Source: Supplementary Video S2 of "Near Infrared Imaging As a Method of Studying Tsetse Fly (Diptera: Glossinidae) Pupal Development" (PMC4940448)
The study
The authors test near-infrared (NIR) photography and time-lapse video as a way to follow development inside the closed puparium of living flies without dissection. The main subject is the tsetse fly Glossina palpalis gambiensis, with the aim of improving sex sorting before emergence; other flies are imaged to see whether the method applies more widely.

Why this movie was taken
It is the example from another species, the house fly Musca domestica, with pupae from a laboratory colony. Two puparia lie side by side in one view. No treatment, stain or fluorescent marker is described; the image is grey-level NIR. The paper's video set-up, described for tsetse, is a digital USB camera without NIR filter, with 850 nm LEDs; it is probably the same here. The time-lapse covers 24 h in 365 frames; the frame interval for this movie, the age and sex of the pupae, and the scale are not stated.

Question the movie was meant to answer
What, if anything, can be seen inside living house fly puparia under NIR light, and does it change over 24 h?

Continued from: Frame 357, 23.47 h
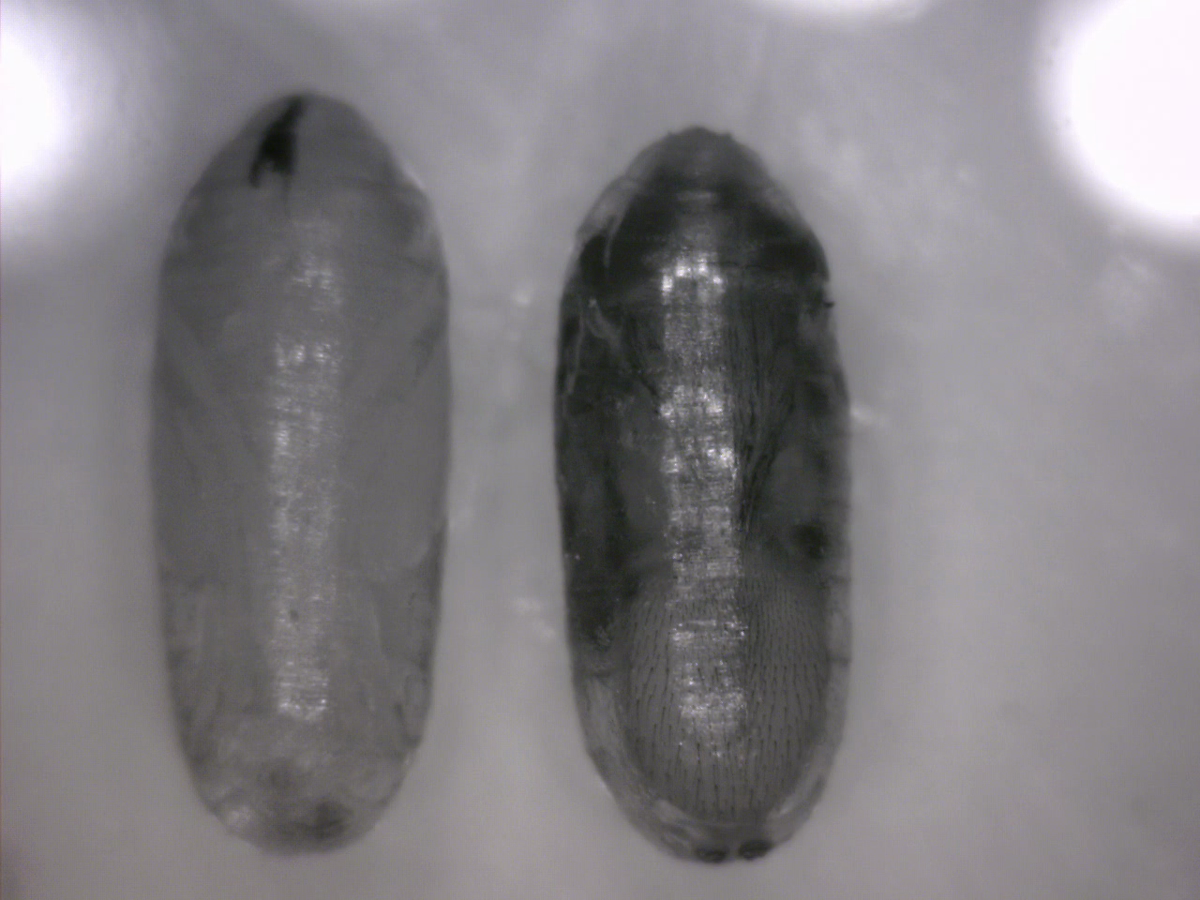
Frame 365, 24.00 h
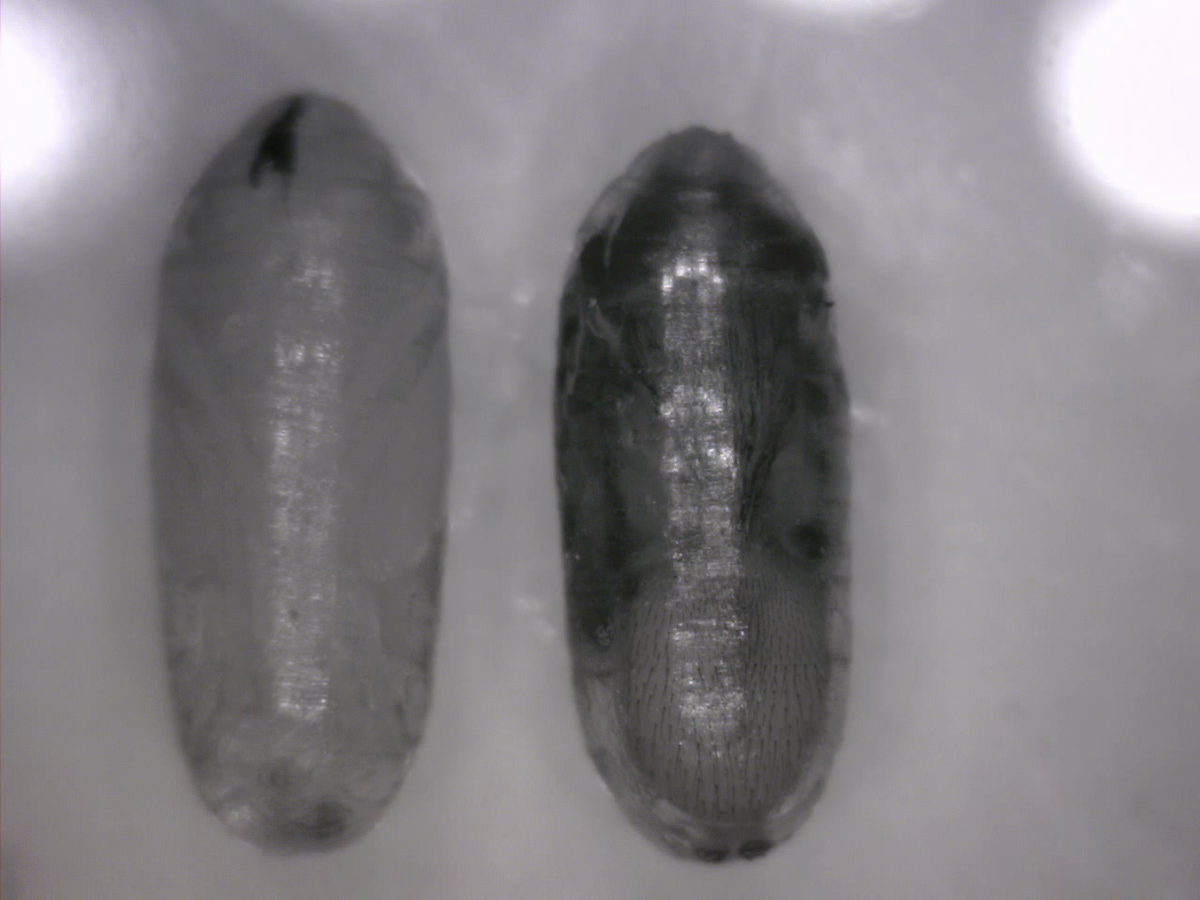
The back-up animal darkens only slightly more over this last half hour, by roughly 2% on the abdomen, and ends the recording as a late pharate adult still enclosed in its puparium. Its thoracic and abdominal bristles keep their length and spacing, which supports a slowing of melanization but not yet its end. The patch at the rear of the thorax stays in place and remains unidentified. The spaces between the abdominal bristles have lost about a quarter of their brightness over the movie yet stay paler than the thorax, and the body has not pushed forward, so emergence has not begun.

Over 24 h, the movie shows the eye regions darkening steadily from the start, then the front of the head, thoracic bristles and abdominal bristles melanizing in turn over about eight hours, through the intact puparium. The belly-up animal never shows bristles, but the sides of its head have darkened by roughly 12% and 5% in two eye-like patches since about 7-10 h. It is therefore probably a younger fly that is alive and developing, although its survival after the recording is unknown.

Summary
Inside each puparium, the fly builds its adult body within the pupal cuticle, then darkens it with melanin that still absorbs NIR passing through the tanned shell. At 0 h neither fly showed adult pigment. In the back-up animal, two patches at the sides of the head, probably the maturing compound eyes, darkened steadily from the start, by about 10% at 6 h and 19-24% at 12 h. A faster phase followed: the front of the head darkened from about 14.5 h, thoracic bristles appeared as dots from about 15.5-16 h and became strokes by 17-18 h, and a first faint abdominal row appeared by 18.7 h. Ordered rows covered most of the abdominal back by 20.2 h and lengthened into strokes by about 22.5 h, probably as pigment revealed shafts that had already grown. The flanks, probably folded wings, darkened from about 19 h. Change then slowed without stopping, and the fly remained enclosed at 24 h, a late pharate adult. The belly-up animal kept its cast mouthhooks and appendage sheaths and showed no bristles, but similar eye patches formed from about 7-10 h and reached about 12% and 5%. It is probably a younger, living fly.

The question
The movie answers clearly that adult structures can be seen through the intact house fly puparium and that they change within 24 h. Comparing 0.00 with 12.13 h shows the eye regions of the back-up animal darkening; 18.73 h shows thoracic bristles, and 22.62 and 24.00 h show ordered abdominal bristles and the dark, wing-like flank. In the belly-up animal, 0.00 against 24.00 h shows faint darkening at the two sides of the head. Both animals therefore change, by different amounts. The answer is partial on how general the sequence is: with two pupae of unknown age and sex, one seen from each face, and no emergence, stage, sex and survival cannot be verified. Two small steps in brightness, at 18.73 and 22.68 h, affect animals and background alike and are not biological.

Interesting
1. Paired patches at the sides of the head darken many hours before bristles, in both animals. In tsetse pupae under NIR, eyes darken while the body is still largely unmelanised (PMC10191111), so eyes are likely here too. What absorbs is uncertain: screening pigment, denser eye tissue, or loss of scattering fat. Dissecting or CT-scanning matched pupae, and imaging eye-pigment mutants, would separate these.

2. Thoracic bristles darken about two to three hours before abdominal ones, and the front of the head about an hour before them. In the horn fly, another muscid, the wings turn grey first, then head and thorax bristles and the ptilinum (PMC3465833); here the presumed wings darken only from about 19 h. NIR may miss their first pale pigment, the flanks may not be wings, or the house fly may differ. I am fairly sure of the order seen, in one animal; glare and shell opacity could shift apparent onset. Imaging many aged pupae from the belly and the back, with regional tests for tyrosine hydroxylase and phenoloxidase, would test it.

3. A compact dark patch forms at the rear of the thorax on one flank, distinct by about 20.2 h and deepening to the end. It could be a bristle cluster or a folded leg joint; its identity is a guess, and the dark opposite flank may hide a partner. Opening the puparium after filming, or filming it rotated, would identify it.

